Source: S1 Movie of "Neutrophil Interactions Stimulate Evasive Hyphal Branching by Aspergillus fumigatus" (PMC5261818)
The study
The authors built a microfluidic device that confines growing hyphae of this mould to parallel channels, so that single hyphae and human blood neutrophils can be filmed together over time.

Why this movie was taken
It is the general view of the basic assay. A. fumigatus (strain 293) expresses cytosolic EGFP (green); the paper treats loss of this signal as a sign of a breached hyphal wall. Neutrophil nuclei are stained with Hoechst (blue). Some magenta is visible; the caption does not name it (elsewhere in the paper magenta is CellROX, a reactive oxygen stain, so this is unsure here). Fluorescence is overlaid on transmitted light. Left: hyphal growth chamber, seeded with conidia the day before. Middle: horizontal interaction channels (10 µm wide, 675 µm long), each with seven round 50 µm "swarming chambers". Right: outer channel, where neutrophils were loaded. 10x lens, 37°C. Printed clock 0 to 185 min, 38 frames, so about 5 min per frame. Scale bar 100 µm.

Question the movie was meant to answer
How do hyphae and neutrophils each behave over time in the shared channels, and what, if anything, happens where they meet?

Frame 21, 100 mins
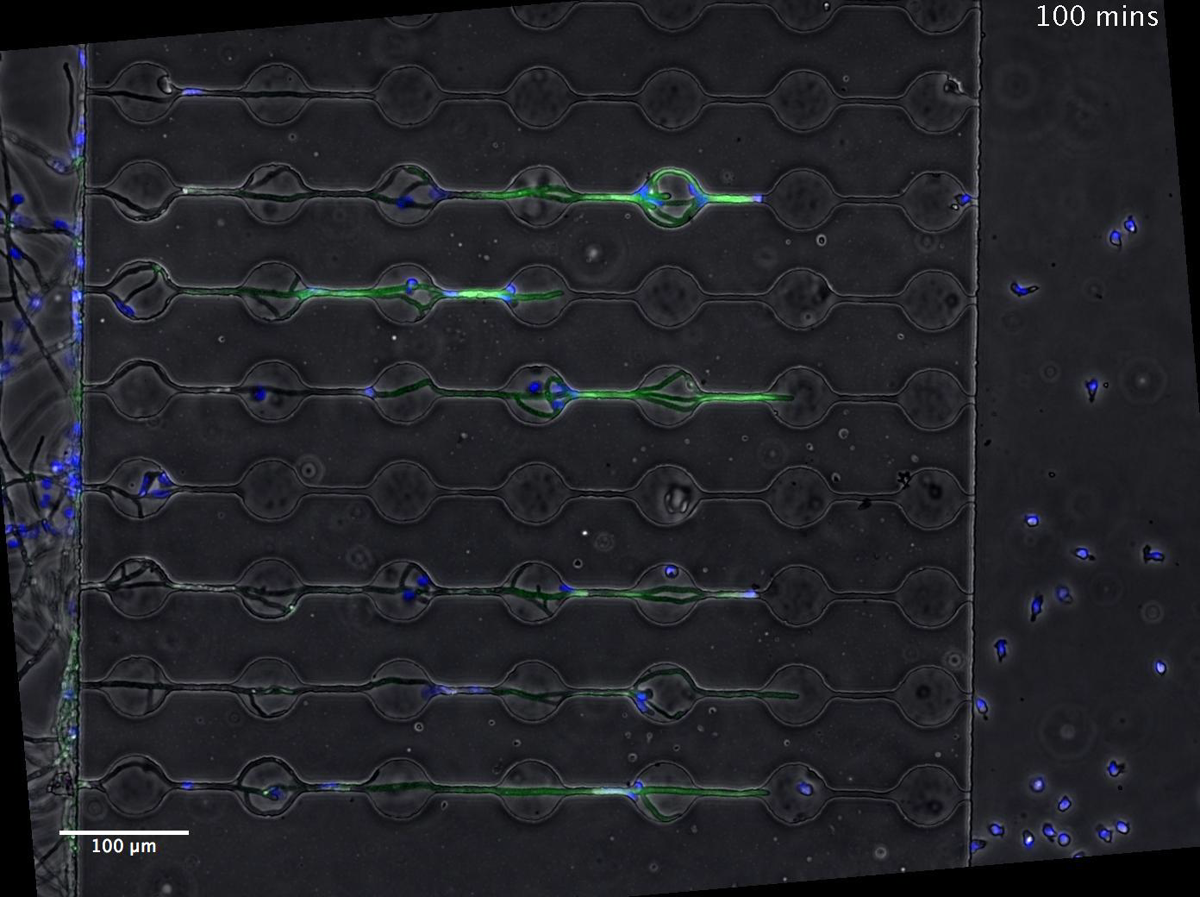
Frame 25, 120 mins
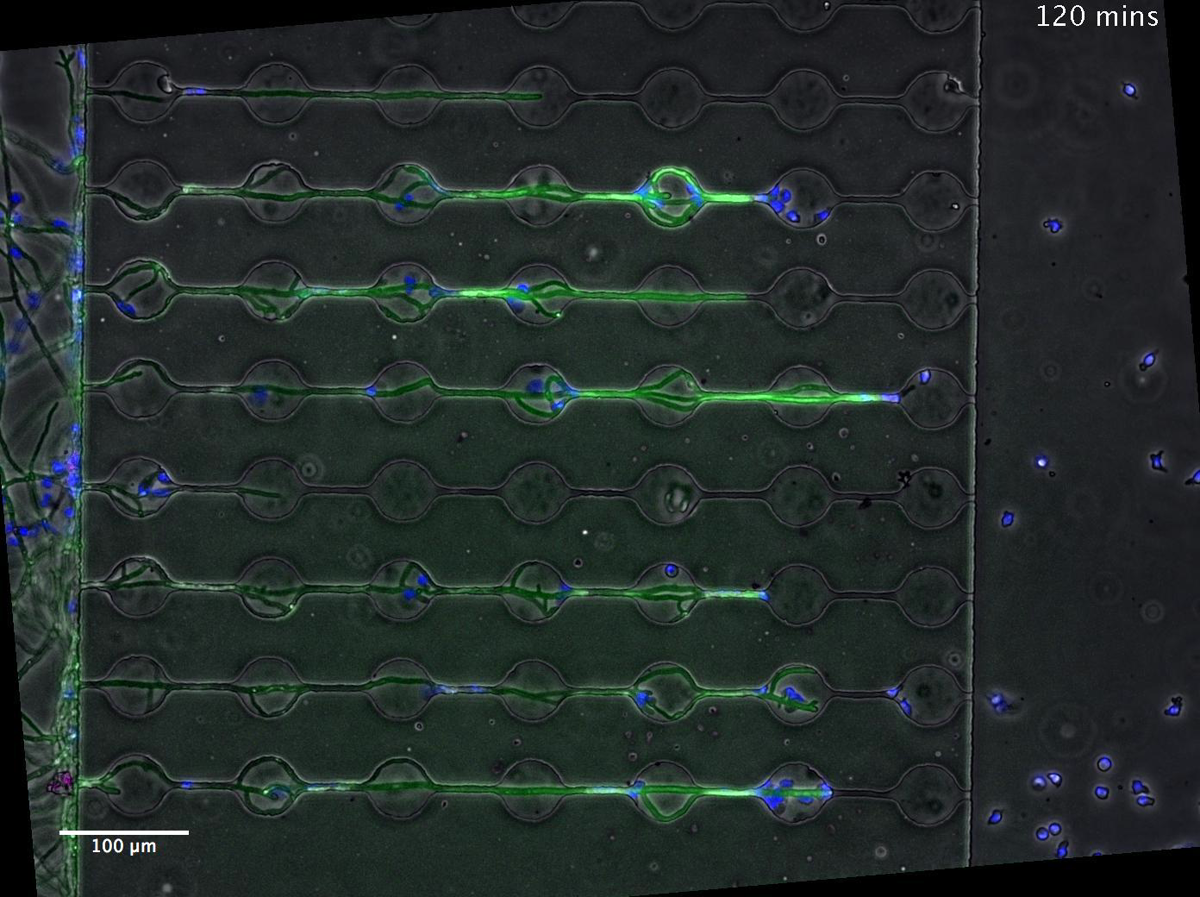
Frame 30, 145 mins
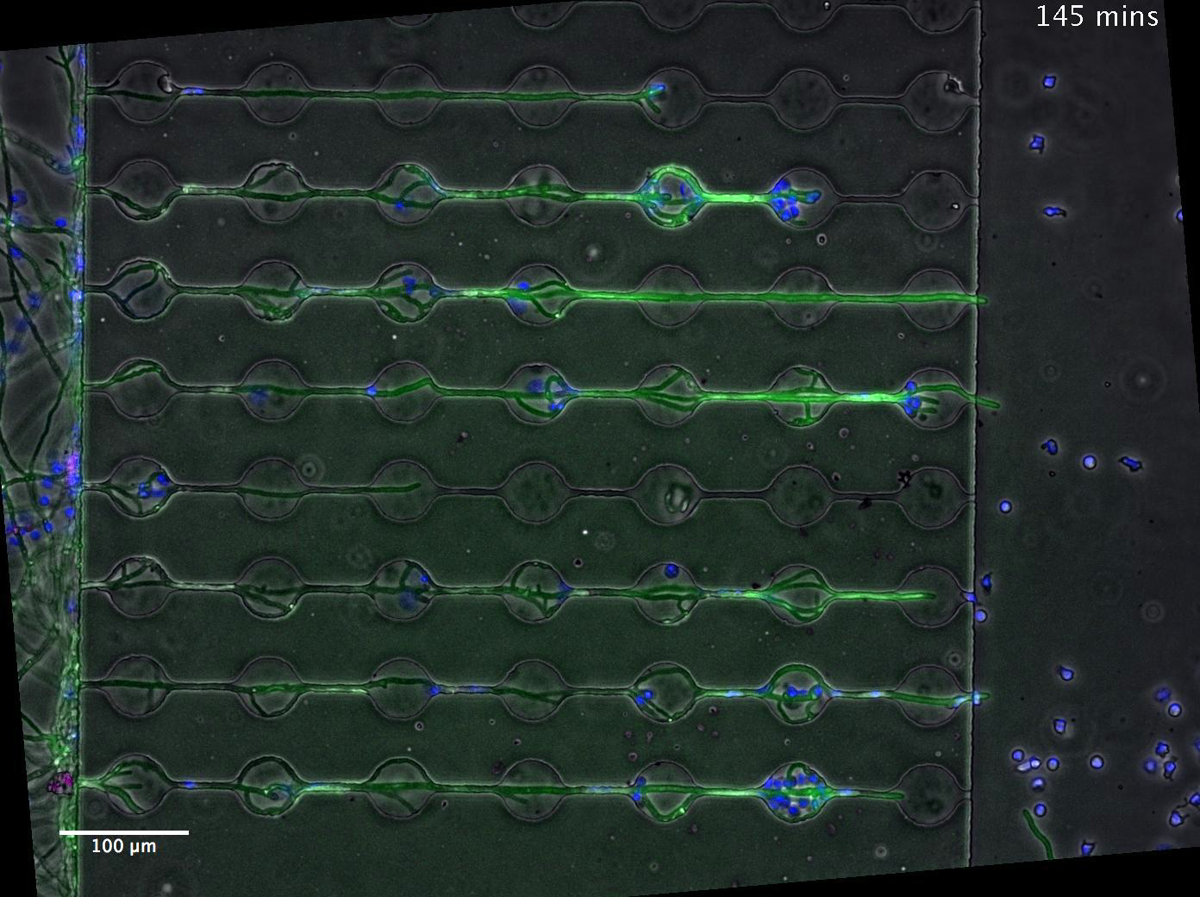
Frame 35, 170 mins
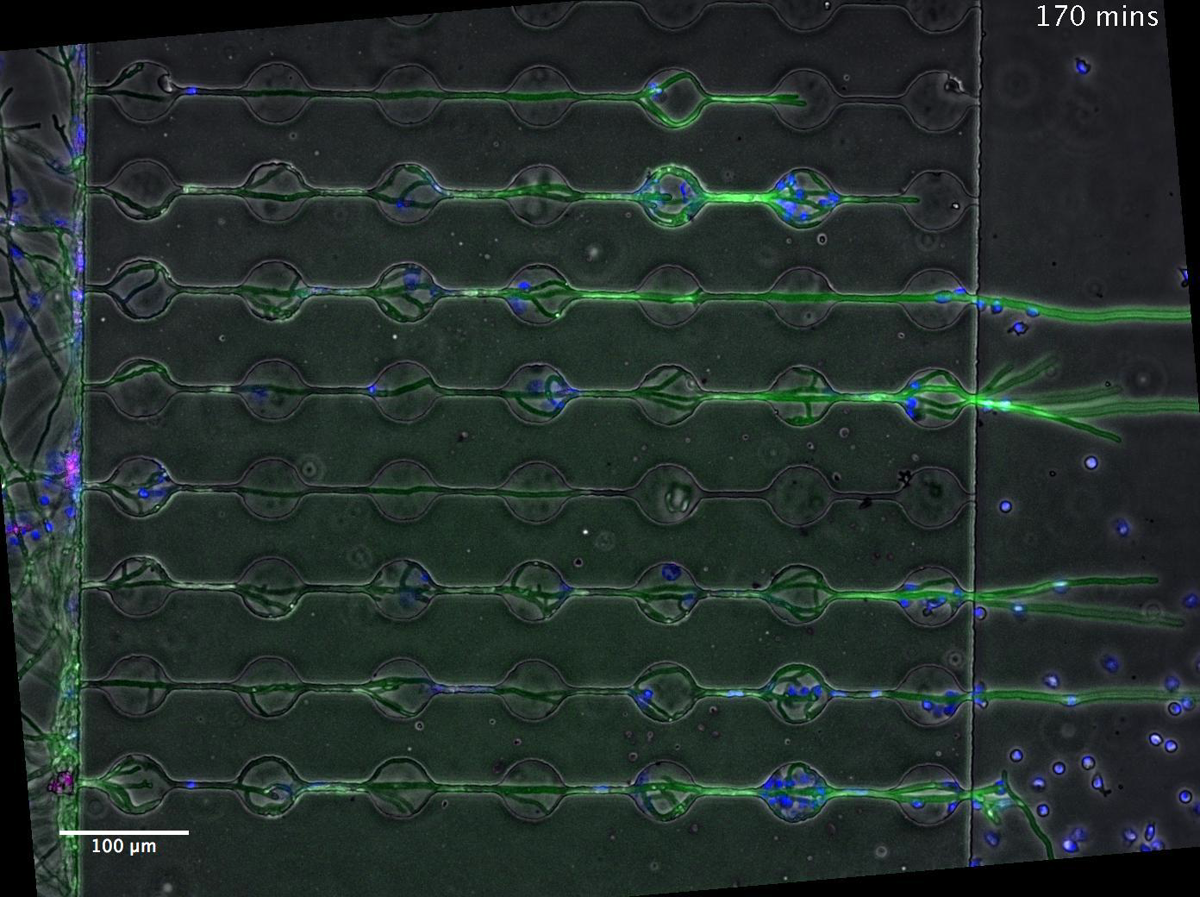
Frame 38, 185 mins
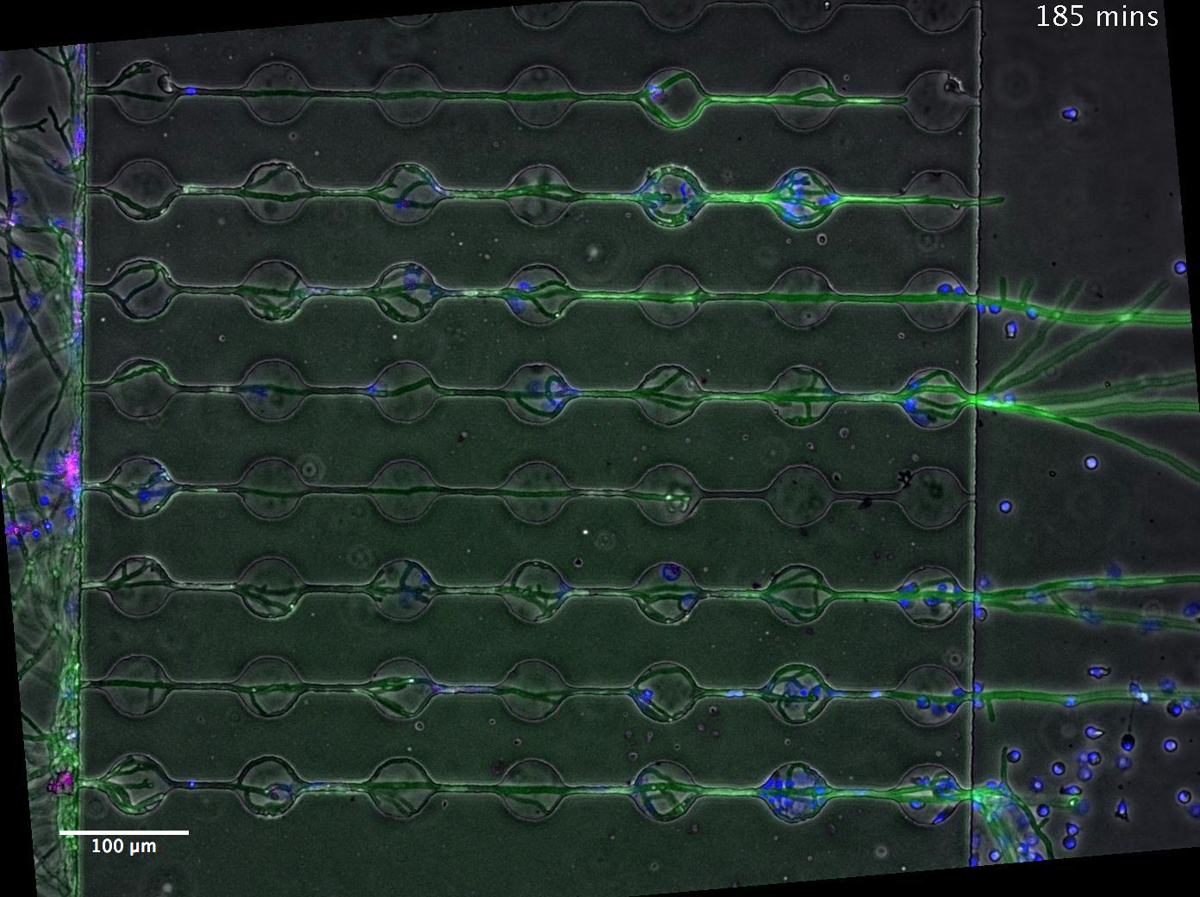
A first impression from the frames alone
A neutrophil nucleus disappears in the same interval as the adjoining branch loses EGFP and gains weak Hoechst signal. Seen, as recorded in the notes: between 130 and 135 min the compact nucleus vanishes, the touching branch loses EGFP, and the branch and chamber gain weak Hoechst signal, while a neighbouring hypha keeps EGFP. Inference: neutrophil lysis or DNA release may have coincided with a local wall breach, with Hoechst entering or coating the dead branch and a septum sealing off the neighbour. This is the only candidate in the movie for killing tied to the death of one attacker. The order of the two events is unresolved at 5 min.

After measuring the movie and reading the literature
Neutrophil nucleus bursts; fungal branch death not shown
A white blood cell that had sat on a mould branch for over an hour lost its compact nucleus within 5 minutes and weak blue DNA dye spread through its small chamber, but the branch dimmed no more than many untouched stretches of mould, so the film does not show that this cell's death killed it.

What is missing comes first. No DNA-release or wall-permeability stain was used and frames are 5 min apart, so neither NETosis, nor a wall breach, nor their order can be tested here. The EGFP test that could be run came out against the claim.

The neutrophil half is real, in one cell. It sat against a hypha from about 50 min. Its nucleus is compact at 130 min and gone at 135: peak blue falls from 152 to 31 with 47% of the box signal left as haze. The field did not move or defocus, and no compact nucleus appears elsewhere along the row. Blue rises at that moment in the hyphae and the medium of this chamber, not in its exit channel. Lytic death is the best reading. Two other nuclei, in rows 4 and 6, became round clouds with their summed blue kept. The reported cell formed no such cloud and its box signal fell to 28%, so NETosis is less sure here.

The fungal half is weak. The branch seems to turn from green to blue, but most of the raw green step is whole-field flicker, and the blue is chamber-wide. After correction the branch is 29% dimmer and its nearest part 35% dimmer, with the upper hypha steady. That pattern fits local damage. Yet 29% and 17% of similarly bright tiles elsewhere fell as much, the lower hypha and exit dimmed too, and the near branch did not fade in transmitted light. A sealing septum is conjecture.

The other two events split. Beside row 4's cloud EGFP rose, though only one usable frame precedes it. Beside row 6's cloud, EGFP on one side fell to 0.64 and then 0.36, lower than all but 6% and 2% of tiles, while two other segments stayed within the spread. So no event of three shows a prompt drop beyond 5% of the null, and one shows a later one, uncorrected for the many comparisons. The first reader's 'only candidate' is not right: row 6 is the stronger case.

The paper already shows NETosis at attached cells and GFP quenching as killing, and counts NETs. Its figure cut from this movie, Fig 6A, shows only branching. Earlier time-lapse work found NETs on this mould with late, moderate killing, and a later study found PAD4-dependent NETs dispensable for killing. No independent repeat exists in the two other movies opened. A known process, with an unproven link to branch damage.

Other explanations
1) Neutrophil crawled away: about 6%. For: box signal falls to 28%, and the crowded growth chamber about 45 px to the left could hide it. Against: no compact nucleus appears in the row, and the chamber haze lasts to the end.
2) Focus or display artefact for the nucleus: under 3%. Against: stable registration and sharpness, and the change is local.
3) Apparent EGFP step made mainly by display flicker and added blue: about 60%. For: 4.7 of the 6.6 raw units are background; colour is stored in coarse blocks; medium and hypha gained blue alike; 17-29% of tiles fell as much. Against: the upper hypha did not fall.
4) Real slow EGFP decline unrelated to the cell: about 25%. For: exit and lower hypha fell too; median tile ratio at 15-30 min is 0.74-0.78. Against: the upper hypha stayed at 1.15 over the same later frames.
5) Real partial breach with a septum sealing off the neighbour: about 15%. For: dimming greatest near the cell, upper hypha spared. Against: about 70% of corrected EGFP remains, no loss of transmitted-light contrast, no septum visible.

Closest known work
Nearest: PMC5261818 (source; passages and figures opened). Same: NETosis at attached neutrophils (Fig 3C), GFP quenching as killing (Fig 3B). Differs: the two are not linked at one contact.
PMC2861696 (opened, passages): time-lapse NET formation by human neutrophils on A. fumigatus, greatest with hyphae; NET-dependent hyphal killing late and only moderate. Differs: no per-branch reporter at a contact in the passages read.
PMC5986955 (opened, passages): PAD4-dependent NETs form but are not required for hyphal killing. Differs: not single-contact timing; it also cites studies where DNase reduced killing.
PMC5345055 (search abstract only): Woronin bodies close septal pores after injury in A. fumigatus.
PMC7157820 (search abstract only): neutrophil vesicles enter hyphae.
Left as new: only the contact-level timing question, which this movie does not answer.

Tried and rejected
Raw G-R step as proof of EGFP loss: rejected, background flicker. Fade over frames 17-22 as an earlier killing: rejected, display floor changes at frame 24. Blue as a mark of the dead branch: rejected, medium rose as much as hypha. Transmitted-light fading as a sign of leakage: absent in this branch; beside row 6 it rose from 3-4 to 8-12, but the cloud confounds that. Automatic search for collapsing nuclei: 5 hits, including this event as the deepest; it missed 2 of the 3 dispersals seen by eye, and the other 4 hits were not checked, so it gives no rate. S2 as a replicate: rejected, apparently the same field.

